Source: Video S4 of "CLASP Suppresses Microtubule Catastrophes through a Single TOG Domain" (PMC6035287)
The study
The authors rebuild microtubule growth from purified parts, without cells, and test what mammalian CLASPs and their separate domains, such as the TOG-like domain TOG2, do to microtubule ends. Microtubules grow from GMPCPP-stabilised seeds fixed to glass, in porcine brain tubulin at 30°C, filmed by TIRF microscopy.

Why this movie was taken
To follow single growing microtubule ends over several minutes. Three panels are stacked. Top: 30 nM GFP-CLASP2α (full length, green) with 20 nM mCherry-EB3 (red). Middle: 30 nM GFP-TOG2-S (TOG2 plus a positively charged, EB- and microtubule-binding peptide; green) with 20 nM mCherry-EB3 (red). Bottom: 100 nM GFP-TOG2-EB3CH (TOG2 fused to the microtubule-binding domain of EB3; green) with rhodamine-tubulin (red), without separate EB3. EB3 marks growing microtubule ends as comets; seeds are usually made with some rhodamine-tubulin, so they may also look red. Frames are 2 s apart; the printed clock runs from 00:04 to 05:38 (min:sec). Scale bar 1 µm (drawn in the top panel). The bottom panel is empty in the last frame.

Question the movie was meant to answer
How do the growing microtubule end and the fluorescent signals on it behave over time in each of the three mixtures?

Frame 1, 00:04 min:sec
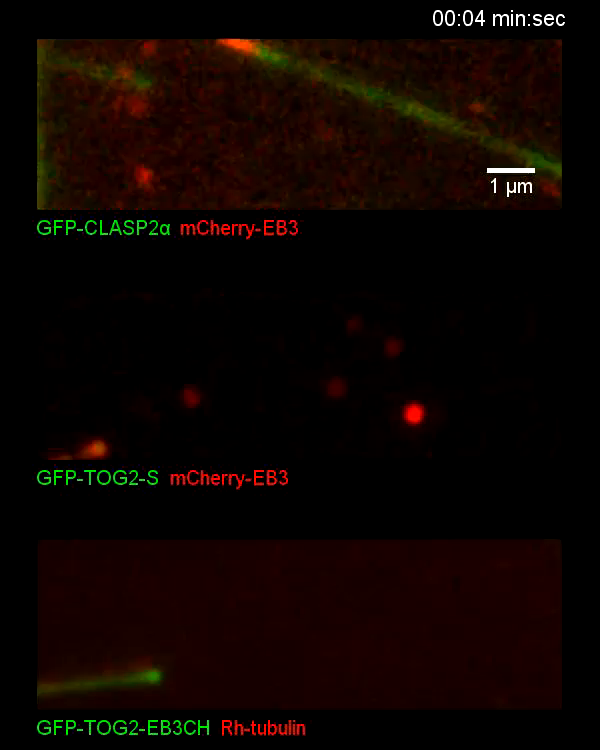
Each mixture contains a microtubule assembled from purified tubulin. GTP-tubulin adds at the end, hydrolysis follows with a delay, and the resulting stabilising cap is what EB proteins recognise. If the cap is lost, protofilaments peel apart and the polymer shrinks (catastrophe) unless something rescues it. In other work, CLASPs suppress catastrophe and promote rescue with little effect on growth rate; this experiment asks how full-length CLASP2α, or TOG2 alone when targeted to microtubules, acts at single ends.

At this moment CLASP2α decorates the microtubule shafts: one long lattice crosses the field and a shorter one ends nearby. The EB3-rich stretch on the long microtubule could be a comet or, if the seed is labelled, part of a seed; one frame cannot decide. TOG2-S and EB3 overlap at the tip of a microtubule just entering the field, consistent with TOG2-S being recruited to the EB-binding cap. The isolated EB3 spots lack TOG2-S and a visible lattice, so they are probably protein stuck to the glass. TOG2-EB3CH binds along its microtubule but is enriched at the very end, as expected if the EB3 domain directs it to the cap without separate EB3. Whether these ends are growing, paused or shrinking must come from later frames.

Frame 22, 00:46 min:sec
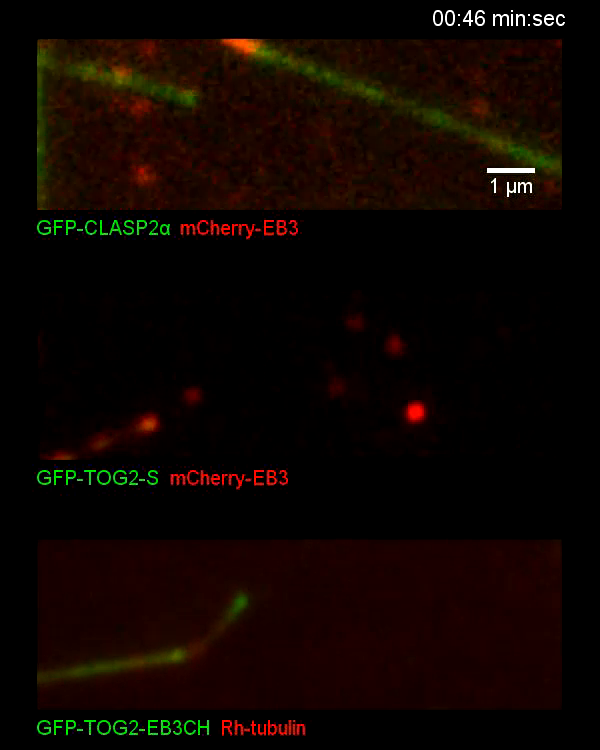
All three ends elongate with no visible catastrophe, so tubulin addition keeps ahead of cap loss. The CLASP2α-decorated end gains about 1 µm and its CLASP2α tip signal fluctuates. The EB3-rich stretch on the long neighbour has not moved, so it is not an advancing comet and is probably a seed. The TOG2-S end gains about 1.2 µm, but its comet splits around 00:20–00:26. A TOG2-S/EB3 comet rides on with the tip, while an EB3-rich patch stops about 0.5 µm behind and is left about 1 µm behind by 00:46. Some protofilaments may have stalled there while others grew on.

The TOG2-EB3CH microtubule changes most, adding over 2 µm. At 00:24–00:34 its tip enrichment largely fades and its newest segment begins to curve away from the straight shaft. The tip enrichment returns from 00:36 as the bend sharpens, and by 00:46 TOG2-EB3CH marks both the bend and the tip. The stretch between carries only about half the rhodamine-tubulin signal of the shaft and even less TOG2-EB3CH. A plausible reading is that some protofilaments outgrew the rest: a thin, flexible partial lattice leads, and a lagging end with its own cap sits at the bend. Lifting out of the TIRF field could also dim this stretch, so protofilament number remains unproven.

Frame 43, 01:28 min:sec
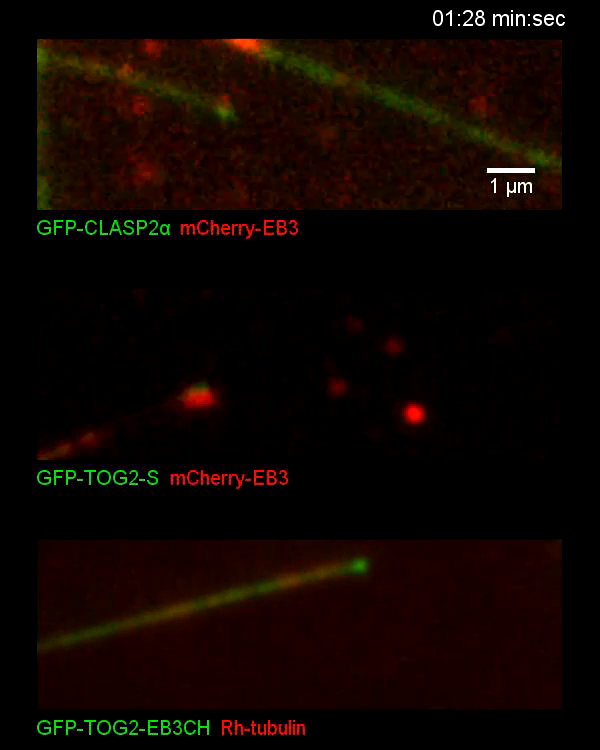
The TOG2-EB3CH microtubule repairs its bent end while still growing. From 00:46 to 00:52 the TOG2-EB3CH accumulation at the bend advances along the leading segment as that segment straightens. By 01:00 the shaft is straight, with no separate rear accumulation. This strengthens the earlier reading: lagging protofilaments probably grew forward, converting a flexible partial lattice into a stiffer tube. The end gains about 2.3 µm overall and keeps its enriched tip, so the defect did not trigger catastrophe. The brief sideways split between rhodamine-tubulin and GFP at 01:00 could come from sequential channel capture of a moving filament, so it need not be two strands.

The CLASP2α end adds about 0.8 µm, with CLASP2α and some EB3 at its tip. The TOG2-S end gains roughly 1.2 µm and reaches the EB3 spot stuck ahead of it around 01:08–01:14. Its brighter EB3 signal at 01:28 therefore includes that spot and cannot be taken as a larger cap.

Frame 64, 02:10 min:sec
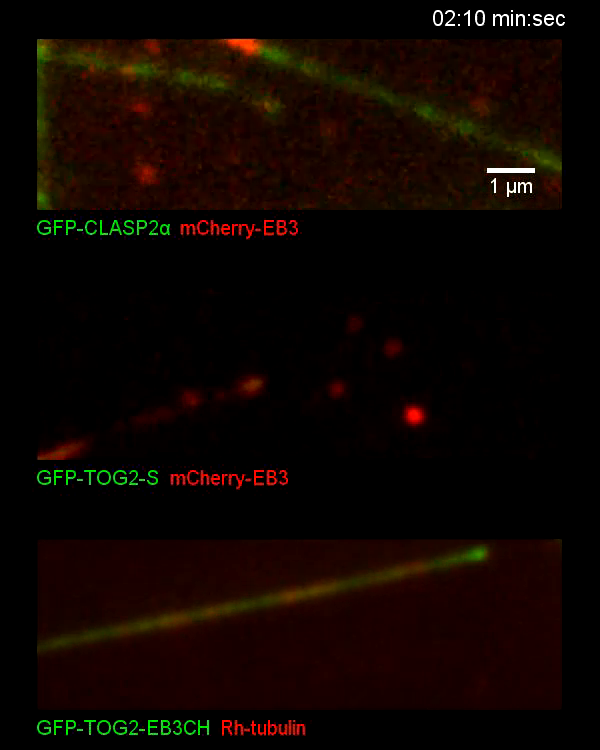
The CLASP2α microtubule is growing with an end that has become uneven: its tip gains about 0.9 µm while the CLASP2α-rich shaft behind it stops advancing from about 01:42. A stretch with little CLASP2α first shows between them at about 01:32 and recurs through most frames after 01:38, carrying roughly a third of the shaft signal. It is better labelled around 01:58–02:06, when the end hooks sideways, and drops again by 02:10, leaving a CLASP2α/EB3 tip on its own. A tip that keeps moving ahead of a stationary shaft edge suggests leading protofilaments with the rest lagging, although uneven binding or movement out of the TIRF field could add to the gap.

The TOG2-S end gains about 1.1 µm and carries its TOG2-S/EB3 comet past the stationary EB3 spot, which stays behind and confirms that overlap inflated the earlier tip signal. The lattice between this comet and the labelled shaft near its base binds only weak EB3 and almost no TOG2-S, so it too may be incomplete.

The TOG2-EB3CH end adds about 2.5 µm, and uneven rhodamine-tubulin patches hold their places along its shaft, so the gain comes from addition at the tip rather than sliding. Its TOG2-EB3CH cap signal dips around 01:42 and returns, with no shrinkage. The shaft swings near 01:56 and back, as thermal bending of a long filament probably held mainly near its seed would produce, and it stays free of a new rear accumulation, supporting lasting repair.

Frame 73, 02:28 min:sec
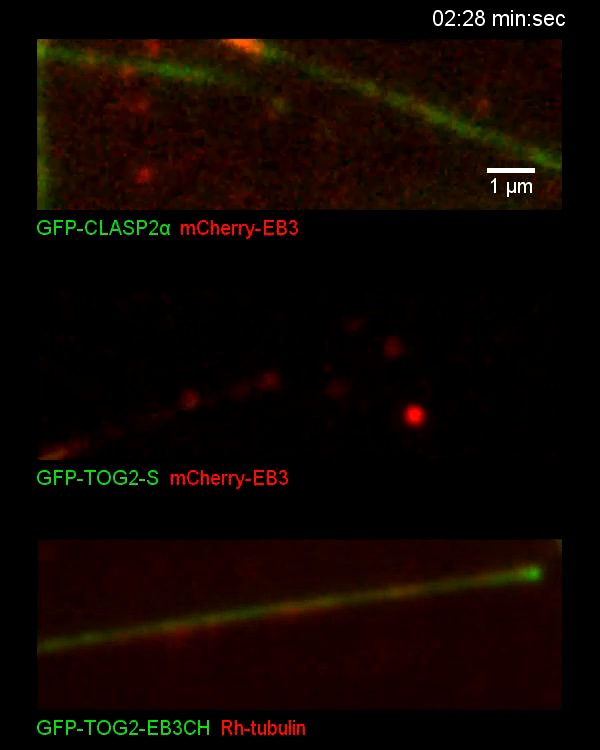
The CLASP2α end slows almost to a halt without collapsing: its tip advances only about 0.2 µm, nearly all of it before 02:16, so net tubulin addition there has nearly stopped. At 02:16 the terminal segment curves sharply aside, its CLASP2α-marked tip shifting about 0.5 µm while the shaft behind barely moves, then it swings back by 02:28. Such local bending suggests a more flexible end, which makes an incomplete, thinner lattice under the CLASP2α-poor gap more plausible than before. Patchy binding could still contribute.

The TOG2-S end creeps forward about 0.35 µm and stops by about 02:24. Its comet peaks near 02:12, loses most TOG2-S by 02:22, and its EB3 fades by 02:28. The cap may be thinning as growth slows, but some stuck EB3 spots dim too, so focus or evanescent-field depth may contribute. No clear shrinkage is visible.

The TOG2-EB3CH end keeps growing fast, about 1.1 µm in 18 s, with its tip enrichment intact. Its shaft bows gently around 02:20–02:22 and straightens, probably by thermal bending of an intact tube.

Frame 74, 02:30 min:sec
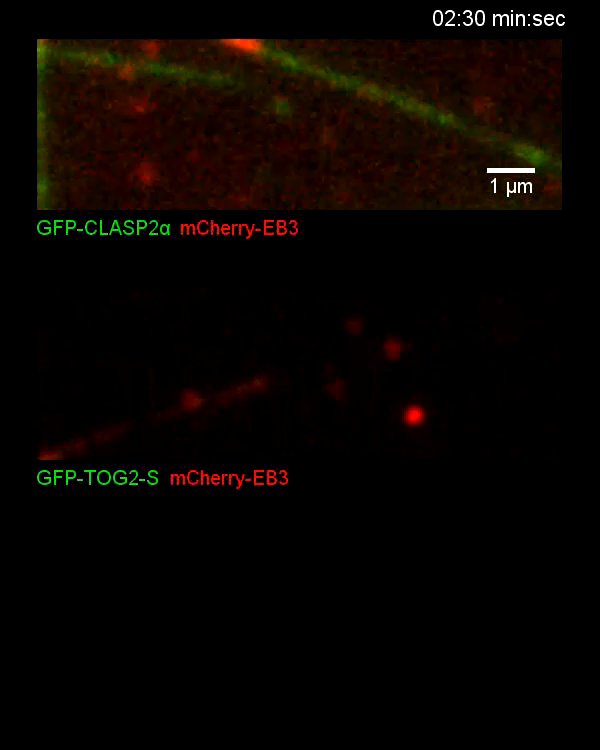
The TOG2-EB3CH record ends here. Its microtubule, background and label vanish together between frames, so the clip has run out and this is not a catastrophe: a depolymerising lattice would shorten from its tip and leave the background in place. When last seen at 02:28, this end still carried its TOG2-EB3CH-enriched cap, after about 8 µm of growth since the start with no visible catastrophe and one bend repaired. Its later fate is unknown.

The TOG2-S end neither grows nor shrinks measurably in these 2 s. EB3 now lies more evenly along the last 1.5 µm or so of lattice instead of as a spot at the tip, and TOG2-S remains undetectable there. The polymer therefore persists without a strong comet, which fits slowed growth and a weaker cap, although one frame of redistribution could be binding noise.

The CLASP2α end stays stalled, with its CLASP2α-marked tip in place beyond the CLASP2α-poor gap.

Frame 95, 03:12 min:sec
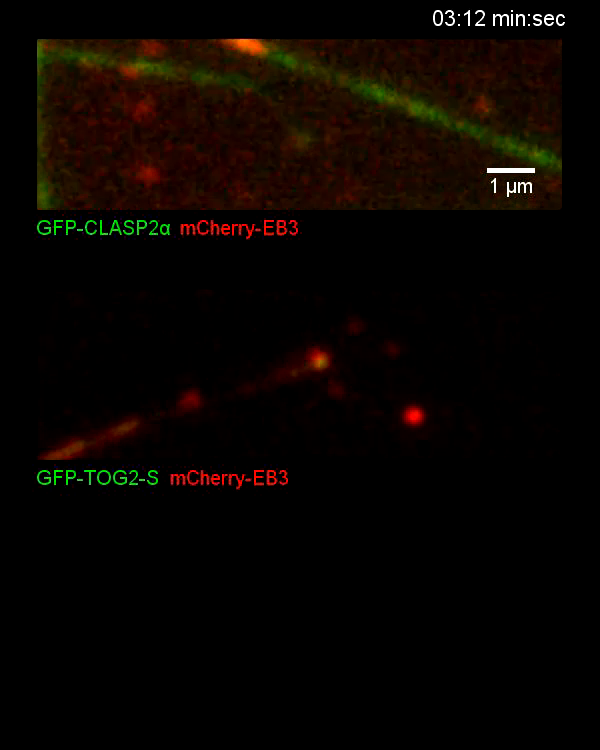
The TOG2-S end recovers from its slow phase without catastrophe. A compact TOG2-S/EB3 comet re-forms at the tip at 02:32, and the end then adds about 1.3 µm by 03:12 at about 1.9 µm/min, the pace it had early on. The stuck EB3 spots do not brighten with it, so a change of focus alone is unlikely. The cap probably regrew as tubulin addition resumed, restoring EB3 sites and recruiting TOG2-S.

A second front now starts far behind that tip. From about 03:06 TOG2-S and EB3 rise together on the old lattice near the microtubule's base, and over the next frames the leading edge of this rise moves steadily toward the tip, about 4 µm behind it at 03:12. A moving edge is not what random binding would give. Lagging protofilaments that have begun to grow again, with their own cap, would explain it, as would a second microtubule growing along the first.

The CLASP2α end pauses until about 02:40 and then creeps on, its tip ending about 0.7 µm farther out, while its CLASP2α and EB3 signals weaken. The tip segment curves aside by 02:36 and stays off-axis, while the CLASP2α-rich shaft inches forward behind a CLASP2α-poor gap. A persistent bend strengthens the case for a flexible, incomplete lattice leading a lagging end, although protofilament number is not resolved.

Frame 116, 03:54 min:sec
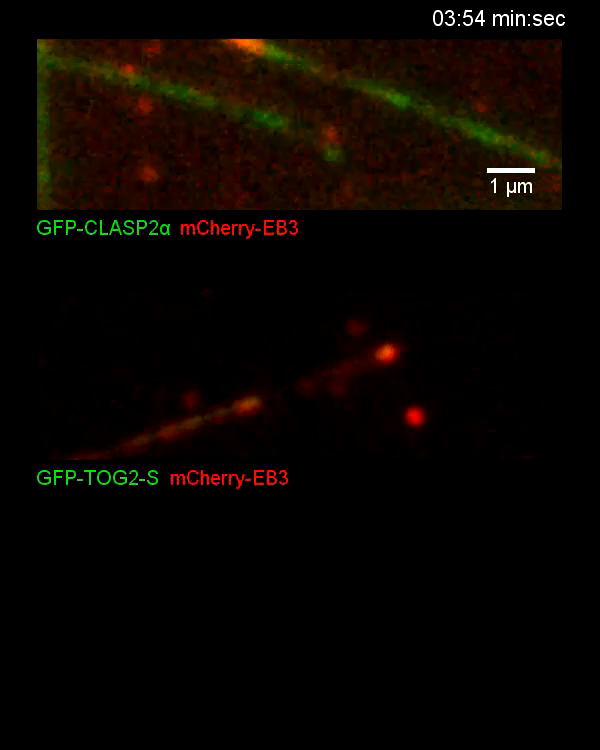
The TOG2-S microtubule appears to be filling in a lattice left incomplete behind its leading tip. The rear TOG2-S/EB3 front advances steadily about 2.6 µm, passing a stuck EB3 spot, while the tip adds only about 1.4 µm and keeps its comet. The gap between them shrinks from roughly 4 to 3 µm. Lattice that the front has passed binds about three times more EB3 than before and regains TOG2-S. The dim segment ahead swings sideways around 03:28–03:40 and back, as a thin, flexible lattice would. Lagging protofilaments with their own cap are therefore the likeliest source of the front, although a second microtubule growing along the first would look similar.

The CLASP2α microtubule starts the same kind of repair. From about 03:24 the edge of its CLASP2α-rich shaft, nearly stationary until then, moves forward about 1.5 µm by 03:54 and at times carries extra CLASP2α at its front, while the tip adds only about 0.7 µm over the whole interval. EB3 and CLASP2α also recover at the tip from about 03:26, which suggests a stronger cap. The shaft pivots toward the tip, so the bend is less sharp. The CLASP2α-poor gap is shorter but still clear, so the lagging part has not yet caught up.

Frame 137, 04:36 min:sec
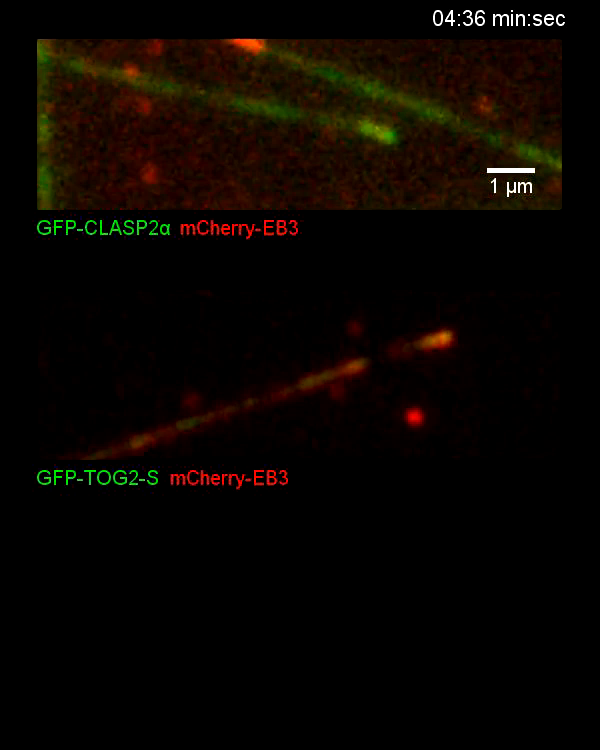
Both microtubules are repairing while they grow, and neither undergoes catastrophe. The CLASP2α microtubule finishes first. Its lagging CLASP2α-rich front advances at about 2.6 µm/min, twice as fast as the leading tip, which gains about 1.0–1.3 µm. The gap looks filled for a moment at 04:00 but is open again at 04:02–04:08, so that frame was a fluctuation in binding or in height above the glass. By 04:16 the shaft and tip form a nearly straight line. At 04:18–04:28 a spot of EB3 and CLASP2α still trails the tip by under 1 µm, as a lagging cap would. It closes on the tip and by 04:36 the two merge in a bright, short terminal stretch. Lagging protofilaments probably caught up and stiffened the tip.

The TOG2-S microtubule's rear front advances another 2.4 µm, passing another stuck EB3 spot, while the leading comet moves about 1.2 µm. Their separation shrinks from about 3 to 1.8 µm, and because the leading comet has lengthened, the front is only about 0.5 µm from the comet's tail. The lattice behind the front is straight and carries TOG2-S, as expected for a completed tube, but a dim stretch persists ahead. A second microtubule growing along the first remains possible.

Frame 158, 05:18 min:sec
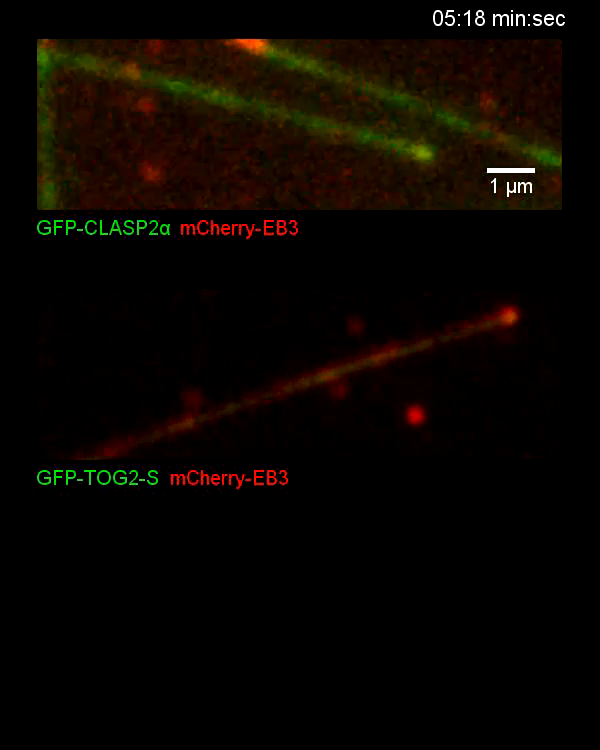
The TOG2-S microtubule has rejoined into a single straight filament while still growing. The rear front keeps its pace of just over 3 µm/min, reaches the tail of the elongated leading comet by about 04:44, and is no longer distinct afterwards. The comet is at its brightest at 04:42–04:44, then falls back to a compact spot carrying both EB3 and TOG2-S in about the same proportion as before, as expected if a lagging cap had briefly merged with the leading one. The tip still adds about 1.5 µm, at about 2 µm/min, so the smaller comet does not mean a stall. The label becomes even all the way to the tip slightly before the front itself could have reached it, so partial straightening of the dim stretch into the TIRF field may also have helped. A second microtubule catching up remains possible, but the single straight shaft favours lattice repair.

The CLASP2α end adds about 0.9 µm and stays straight, with CLASP2α along the lattice, a brighter CLASP2α tip than during the gap, and fluctuating EB3 there. An intermittent EB3 patch on the shaft stays in place as the tip moves away. It coincides with a faint spot already on the glass before this lattice arrived, so it is probably stuck protein rather than a lagging front. The repair appears to hold, without catastrophe.

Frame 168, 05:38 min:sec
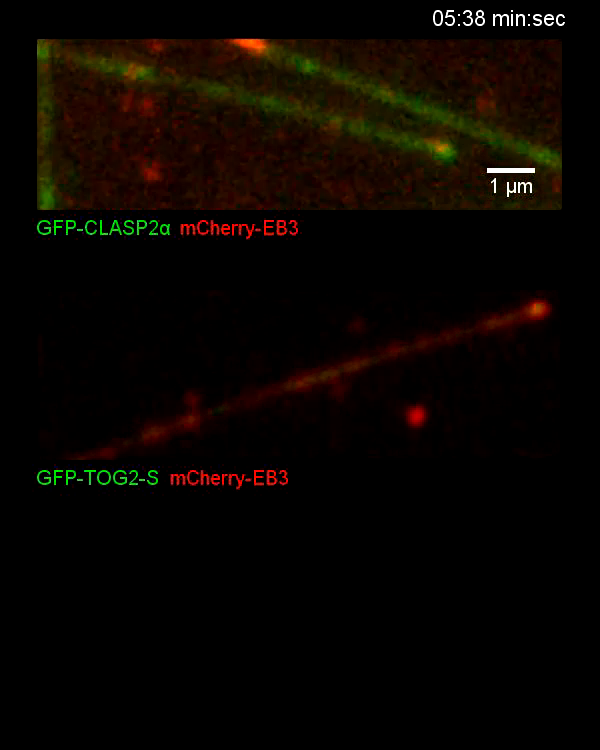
Both remaining ends are still growing when the recording stops, with no visible catastrophe, so tubulin addition has kept ahead of cap loss. The TOG2-S end adds about 0.6 µm and the CLASP2α end about 0.4 µm in 20 s, close to their preceding rates.

The TOG2-S microtubule stays straight with no new rear front, so its apparent repair holds. Its comet weakens around 05:24–05:26, brightens at 05:32–05:36 and weakens again by 05:38, with TOG2-S and EB3 changing together and without a stall or matching brightening of the stuck EB3 spot. The number of EB-binding sites in the cap, or their occupancy, probably fluctuates.

The CLASP2α microtubule swings toward its neighbour at 05:24 and is back by 05:32. The distal shaft curves smoothly without a lasting hinge or CLASP2α-poor gap, favouring thermal bending over a new defect. EB3 and CLASP2α briefly separate sideways at 05:24 and 05:30, probably through sequential capture of the moving tip. These single examples show persistent growth, but cannot measure catastrophe suppression without controls.

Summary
Tubulin adds to the microtubule end, and a stabilising cap persists because hydrolysis lags behind addition. EB3, and constructs directed to the same region, mark that cap.

All three ends grew with no visible catastrophe. The TOG2-EB3CH end gained about 8 µm by 02:28, when its clip ended. The TOG2-S end gained about 9.7 µm and the CLASP2α end about 6.4 µm by 05:38.

Growth was not always even. Each microtubule probably led for a time with an incomplete, flexible lattice, and each was then caught up by a lagging front:
- The TOG2-EB3CH end curved from about 00:26 as its tip label dipped. A rear accumulation then ran forward from 00:46, and the shaft was straight by 01:00.
- The TOG2-S comet split at 00:20–00:26. The lattice behind the leading comet bound little EB3 and almost no TOG2-S until a rear front set off at 03:06 and rejoined the leading comet by 04:44. The leading end also paused at about 02:24–02:32.
- The CLASP2α end showed a CLASP2α-poor gap from about 01:32, nearly stopped at 02:16–02:40, and was caught by a lagging front that set off at about 03:24 and merged by 04:36.

Lagging protofilaments catching up would explain all three, but protofilament number was not resolved. In other work, CLASPs stabilise incomplete ends with lagging protofilaments and promote their conversion into complete tubes, and CLASP2α and TOG2-S promote repair of damaged lattices [PMC7280784].

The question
The movie answers this clearly for these single ends and only partly for the mixtures in general. The CLASP2α end grows with CLASP2α along the lattice and at the tip and with fluctuating EB3, slows while a gap opens, and recovers as the gap is filled from behind (02:10, 02:28, 03:54, 04:36, 05:38). The TOG2-S end carries a TOG2-S/EB3 comet that fades during a short pause and recovers, and a second front follows it until the filament is evenly labelled (02:28, 03:12, 04:36, 05:18). TOG2-EB3CH is usually enriched at a fast-growing tip, with dips around 00:24–00:34 and 01:42, while also binding the shaft (00:04–02:28). The blank panel at 02:30 is the end of its clip. Catastrophe suppression cannot be measured without controls and more microtubules.

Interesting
1. In all three mixtures the lagging front outran the leading tip about twofold: roughly 6 against 3.3 µm/min for TOG2-EB3CH (00:46–01:00, tip to 01:28), 3.6 against 1.9 for TOG2-S (03:06–04:44) and 2.6 against 1.3 for CLASP2α (03:30–04:20). Lagging protofilaments may add tubulin faster alongside an existing partial wall. I am confident of the speeds and moderately confident of repair, since a second microtubule could look similar. Calibrated tubulin intensity or cryo-electron tomography could count protofilaments.

2. Incomplete-looking lattices survived a long time: about 2 min 40 s between the TOG2-S comet split and the start of its rear front, and nearly 2 min between the opening of the CLASP2α gap and its front. The CLASP2α end even bent and paused without shortening. CLASP2α and TOG2-S may hold a partial end until the lagging part restarts. The durations are clear, but the role of the proteins is not shown here. Comparing bent or split ends with and without them would test it.

3. When the TOG2-S end paused (02:24–02:32), its comet lost most of its TOG2-S and about half of its EB3. Both returned within one or two frames as growth resumed, in their earlier proportion. TOG2-S may be more sensitive than EB3 to the state of the cap. Confidence is low, because weak signals may be cut off in the display. Unprocessed two-colour imaging of many pausing ends, with EB3 varied, would test this.

